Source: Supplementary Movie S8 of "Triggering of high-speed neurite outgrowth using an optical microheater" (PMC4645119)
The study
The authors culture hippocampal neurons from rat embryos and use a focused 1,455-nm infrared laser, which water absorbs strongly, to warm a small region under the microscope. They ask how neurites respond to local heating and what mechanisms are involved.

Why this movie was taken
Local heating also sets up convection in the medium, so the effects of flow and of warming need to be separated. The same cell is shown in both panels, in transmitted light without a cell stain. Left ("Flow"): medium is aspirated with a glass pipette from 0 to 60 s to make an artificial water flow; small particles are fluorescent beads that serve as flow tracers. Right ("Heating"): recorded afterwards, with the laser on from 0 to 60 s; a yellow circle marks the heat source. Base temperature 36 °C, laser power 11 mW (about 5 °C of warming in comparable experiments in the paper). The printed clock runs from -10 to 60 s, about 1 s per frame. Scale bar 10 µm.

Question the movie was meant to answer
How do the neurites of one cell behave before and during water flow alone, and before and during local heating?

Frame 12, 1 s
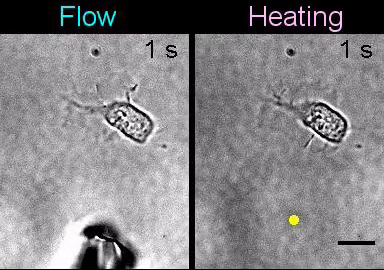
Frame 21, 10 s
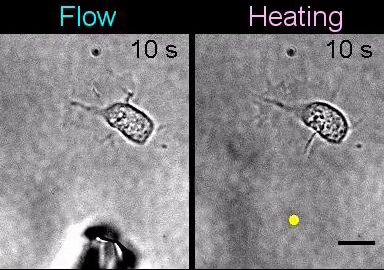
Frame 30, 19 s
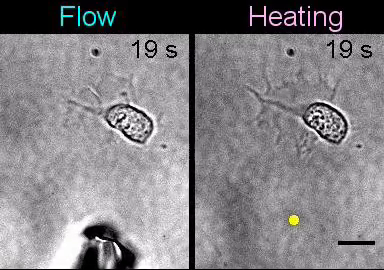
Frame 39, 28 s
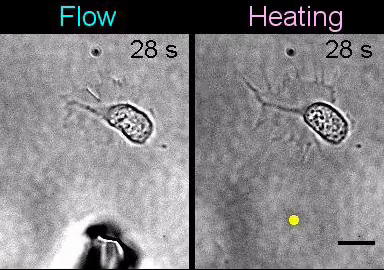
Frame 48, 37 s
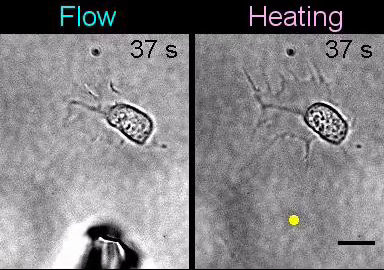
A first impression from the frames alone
Main neurite doubles in length in bursts within about 35 s of warming, then stops while the laser is still on. Seen: the splayed tip at 1 s is a firm advanced shaft at 10 s. A new distal segment appears mainly at 14-18 s, later gains are slower, and length levels off near 25 µm at about 46 s although heating continues to 60 s. The same cell shows no such gain under flow. Established: the cited microtubule growth rate of about 0.3 µm/s cannot build several micrometres in four seconds. Inference: warming releases something fast, such as sliding of existing microtubules, filling of an existing thin filament or a contractility change, and then the supply or permissive state runs out. The stop under constant heat is unexplained and suggests adaptation or exhaustion.

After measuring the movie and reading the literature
Warmed neurite lengthens, then slows; surges remain ambiguous
A young nerve cell's main branch about doubles in visible length within 45 seconds of local warming and then levels off, as the paper already plots, while its short surges could be real fast growth or thin swinging tips coming into view.

Evidence against a purely optical account comes first. In Movie S1, where the membrane is labelled, one of four measured processes of one cell gains 5.6 µm in 5 s after 14 s of heating; its largest unheated 5-s gain is 2.7 µm. My earlier statement that S1 shows no steps was wrong.

In Movie S8 the lengthening is real. Visible length of the main neurite rises from 8.1 µm at 1 s to 24-25 µm at 45 s, while the same cell under flow goes from 12.0 to 11.7 µm. The baseline is a trough: the neurite had shrunk from 11.3 µm at -10 s. Tips were picked by hand, unblinded.

Two steps stand out, +4.3 µm at 14-18 s and +4.0 µm at 25-28 s. The reader's 0.3 µm/s limit is the unheated speed; heated EB1 moves at 0.49 µm/s. The mean, 0.37 µm/s, fits it. Only the steps exceed it.

Whether they are extension is undecided. The new segment gains contrast over 15-19 s, with no detectable filament there before. It later swings from 132° to 45°, so it is mobile. In S1 another process seems to shorten from 17.3 to 15.0 µm, regains 3 µm in one frame, then loses its middle at 17 s while its tip stays visible. That shows visible length can jump by a step's size without matching growth. The remaining two S1 processes never exceed their unheated maximum by more than about 1 µm per 5 s. I put mainly optical steps at about 50% and genuine fast extension at about 40%. Sliding, filling and contractility are untested: S8 has no label.

The plateau, 23-26 µm over 45-60 s, is short, coincides with the swing, and the tip becomes ambiguous. Levelling off under heat was seen in one of three scorable movies (S3); S2's right neurite grows past 60 s. A common stop time is not supported, and exhaustion is untested.

The source paper holds the main result. Supplementary Fig. S7 plots 19 neurites whose rate peaks in the first minute and falls with the laser on; the text ties this to the temperature rise and proposes sliding. Supplementary Fig. S6 shows this cell at 1 and 59 s. Figs 1, 4 and 5 carry no second-scale traces.

Left as new is only the surge timing: one S8 neurite and one of four S1 processes. Fast membrane volume imaging with tubulin would decide it.

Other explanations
1. Genuine fast extension (about 40%), by sliding of existing microtubules or fast actin protrusion. For: S8 steps at 1.1-1.3 µm/s and the S1 lower-left surge (1 of 4 processes). The paper finds 10 nM vinblastine without effect and ciliobrevin D blocking. Against: 2 of 4 S1 processes show no gain above their unheated maximum; the dim distal S1 tip at 17-19 s could also be moving into the optical section. No cytoskeletal label here, so sliding and filling are untested.
2. Rebound from retraction: recovers about 3 µm of the gain, not the rest; flow gives no gain.
3. Supply exhaustion or adaptation as the cause of the stop: untested. The paper ties the response to the temperature rise. S2 growth past 60 s argues against a common 46 s limit.
4. Drift or splice: unlikely; frame differences are uniform apart from the marker switching, and the stationary particle holds. Convection may drive the swing.
5. Hidden tip after about 46 s: crossing filaments may conceal growth, so the plateau is a lower bound.

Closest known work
PMC4645119 (source, opened) is nearest: same cell, rapid rise, slowdown under constant heat and sliding proposal. Left as new: only second-scale surges and tip swinging, cause undetermined. PMC11082174 (opened at keyword passages only): infrared heating of PC12 cells facilitates neurite outgrowth; I saw no seconds-scale steps in those passages. Abstracts only: PMC5544698 (bulk forward movement of microtubules in elongating neurites, no heating in the abstract); PMC4805541 (fluctuating outgrowth with actin waves, no heating in the abstract); PMC2034605 (filopodial force).

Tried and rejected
My first claim that S1 shows no abrupt steps: withdrawn. First S1 lower-left trace: its 16 s value was contaminated by sector leakage, so it was rerun with a barrier. After about 20 s the S1 lower-left trace meets the mask edge and is not used. Fixed-line kymographs: the neurite rotates out. Search for a faint filament beyond 246,88: standing background from -10 s makes it uninformative, though the same score detects the visible segment at 16-24 s. S1 lower-left stop: tip reaches the drawn heat dot. S2, S3, S7 and S10 were judged by eye. Not possible here: focus series, sham cells, tubulin label in S8.

